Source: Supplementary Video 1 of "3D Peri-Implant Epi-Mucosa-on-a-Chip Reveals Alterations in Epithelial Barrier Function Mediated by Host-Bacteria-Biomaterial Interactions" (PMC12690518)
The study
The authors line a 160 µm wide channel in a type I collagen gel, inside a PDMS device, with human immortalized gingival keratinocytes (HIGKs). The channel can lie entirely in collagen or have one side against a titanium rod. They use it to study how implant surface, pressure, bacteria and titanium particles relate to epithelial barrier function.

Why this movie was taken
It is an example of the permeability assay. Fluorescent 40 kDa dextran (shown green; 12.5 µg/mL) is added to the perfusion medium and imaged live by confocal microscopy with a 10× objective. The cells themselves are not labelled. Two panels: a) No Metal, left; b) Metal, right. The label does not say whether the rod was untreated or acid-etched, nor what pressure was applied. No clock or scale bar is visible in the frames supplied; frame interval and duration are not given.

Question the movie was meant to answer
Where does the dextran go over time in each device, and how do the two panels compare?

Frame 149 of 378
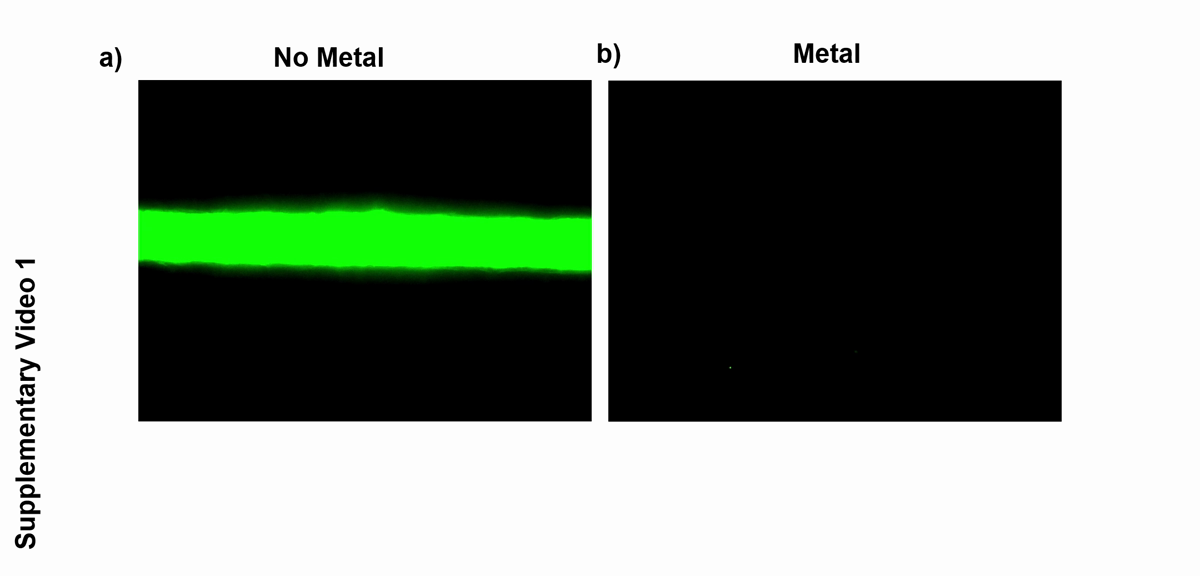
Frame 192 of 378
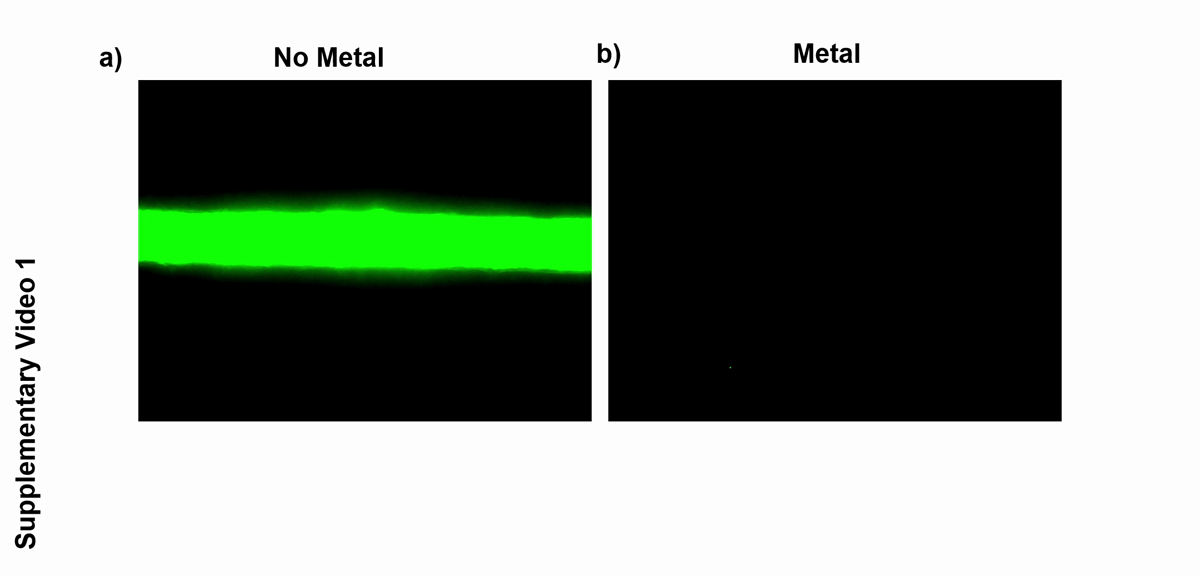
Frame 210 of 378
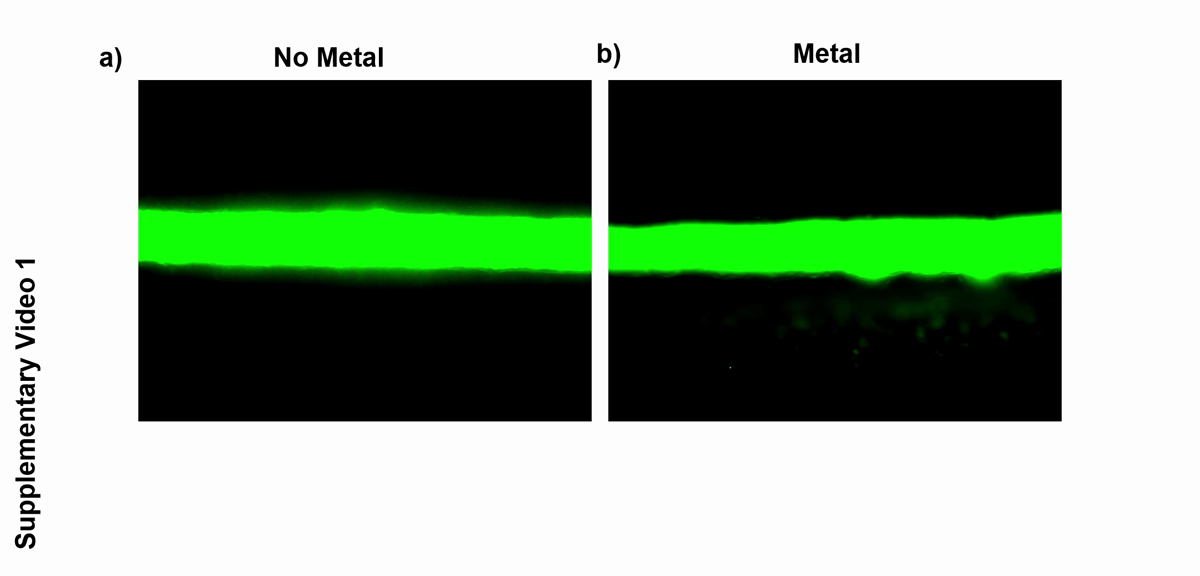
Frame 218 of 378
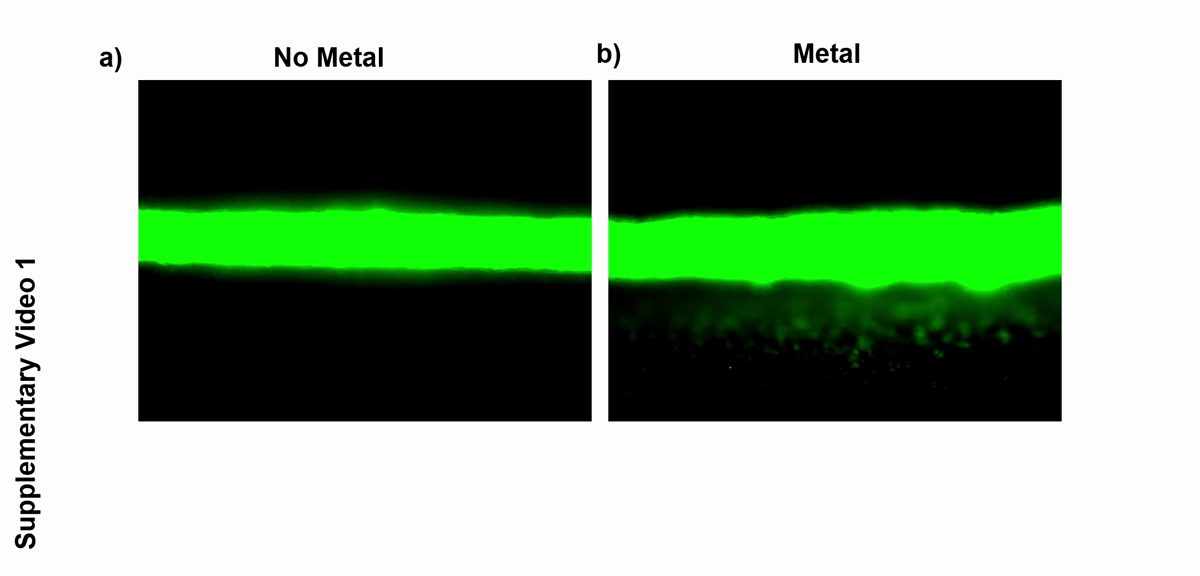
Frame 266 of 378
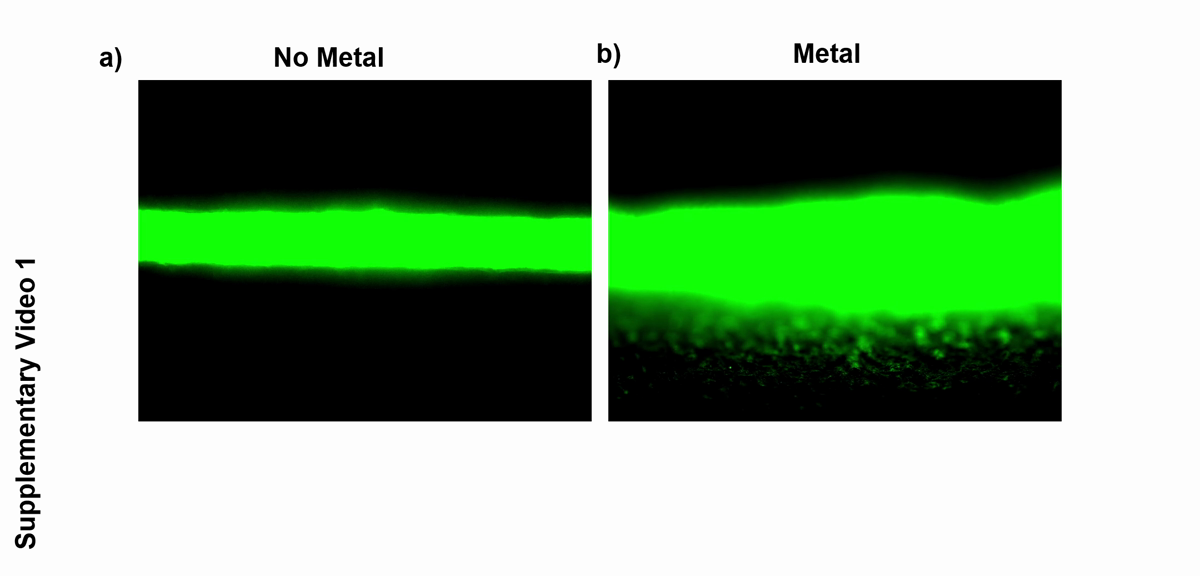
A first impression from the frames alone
Signal appears at a distance before the intervening strip fills. Seen: at frame 210 faint patches lie roughly a lumen width beyond the column, with a darker strip between. The strip fills with haze by frames 214-224, and the patches are stronger toward one end of the channel before extending to the other. Established: diffusion from the lumen in one plane gives a signal that falls steadily outward, so a remote patch with a dark gap does not fit. Inference: tracer may arrive by an out-of-plane route, such as a fluid film over or under the curved rod. The strip could alternatively be the unlabelled epithelium or a shadow, with the patches lit by scattered light. A real bypass would mean the assay measures gel-metal sealing as well as keratinocyte junctions.

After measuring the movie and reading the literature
Remote glow beside titanium: surface light or film
In one chip, a patchy green glow appears beside the titanium rod before the strip next to the channel fills; it does not behave like dye spreading outward in the imaged plane, but the movie cannot tell whether it is light from the metal surface or dye that reached it by another route.

No test in this movie can identify the source of the remote glow: reflectance, z-stacks and a cell-free or sealed-tube control are missing, and there is one metal device. What follows separates the seen from the inferred.

Seen. The paper asks whether dextran leaks from an epithelial tube beside titanium. In the first image with a full column (file frame 210), 68% of columns show a second maximum about 39 px beyond the lumen edge, after a trough near zero at 16 px. The collagen side of the same device shows it in 0%, and No Metal at 0 of 11 times. At 30-50 px the metal side lights before collagen at equal distance in 84 of 84 sampled columns. The first reader's observation stands.

Also seen: the patches brighten almost as one fixed pattern. A fit in one third of the channel predicts the others between adjacent images with r 0.95-1.00 in 12 of 12 trials. Their apparent extension from one end is therefore mainly a display threshold effect, though over longer intervals the left end lags modestly (r falls to 0.82). Light far from the lumen does not lag light nearer to it, while the same test on collagen detects the lag of a diffusion front. Diffusion in the imaged plane is thus a poor account of the patches, as the reader argued.

Inferred. I favour dextran light reflected or scattered by the rod (about 55%). The texture is static and sharpens with distance as a tilted surface would; the rod is opaque and 1 mm wide. Evidence against me: measured from its own edge, the strip fills faster than collagen in 27 of 27 comparisons, and near-patch growth follows square-root time better than it follows the opposite edge of the column. Far specks follow that edge closely in sum, but in only 541 of 916 pixels better than square-root time. A fluid film between gel and rod (about 30%) remains open. Titanium seals do leak a 40 kDa tracer in rats, which makes it plausible but tests nothing here.

The dextran figures 4, 5, 6, 8 and S4 were opened. Two panels show unexplained granular or streaked metal-side signal; Fig 4a does not. Passages read do not discuss it. Permeability uses intensity next to the cell layer, side unspecified, so inclusion of the metal side could affect it; whether it did is unknown. The collagen side of this device also spreads, so its leak does not rest on the patches.

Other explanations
(a) Out-of-plane tracer film or wedge between gel and rod: about 30%. For: early onset on the metal side only (84 of 84 columns), strip faster than collagen (27 of 27), sqrt(time)-like patch growth, left-end lag. Against: nearly fixed relative pattern, no outward lag. A film already open and filled along its length would meet both. Not excluded.
(b) Out-of-focus haze from leaked tracer or lumen above or below the plane, without metal reflection or film: about 10%. For: blurred near patches. Against: sharp far specks; none on the collagen side.
(c) In-plane diffusion from the lumen to the patches: <3%. Against: gap, onset order and near-to-far test; the same test does detect diffusion on collagen.
(d) Dark strip is unlabelled epithelium: about 2% as sole cause; no such band on the collagen side or in No Metal, and the strip fills.
(e) Display or compression artefact: <1% as sole cause. Clipping deepens the gap and exaggerates axial spread, but a local maximum remains above black level (12 versus 30) in the next image.

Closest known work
Nearest opened on the biology: PMC7254254 (passages). 40 kDa horseradish peroxidase penetrates deeper beside untreated titanium than Ca- or Zn-treated implants in rats (1306 versus 927 and 1013 um). Same: similar-mass tracer testing the epithelium-titanium seal. Differs: fixed histology, no live image, no remote patch.
Nearest opened on the optics: PMC8484612 (passages). Strong surface background in confocal REFLECTION imaging; glass, not fluorescence or titanium, so only an analogy.
PMC12690518 (source, opened): same assay; feature visible, not discussed in passages read.
PMC8812907 (opened): abutment-seal model; keyword hits give no tracer assay, only a citation to HRP penetration.
PMC6594065 (opened): no keyword match.
PMC9138963 (listing only): gingival epithelium-capillary chip.
Nine searches found no description of this effect in a metal-containing permeability chip. What is left as new is only a caution for this assay, from one device.

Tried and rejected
Strip filling identically to collagen: rejected on recheck (0 of 27 bin-distance comparisons equal; metal brighter). Far-speck tracking of the opposite edge as a discriminator for reflection: weakened (541 of 916 pixels; patches prefer sqrt time). Strong axial front: mostly thresholding, with a modest residual left-end lag. In-plane diffusion to the patches: rejected. Red channel to recover lumen brightness: no usable range. First No Metal control: bug, redone. Micrometre conversion: no scale.

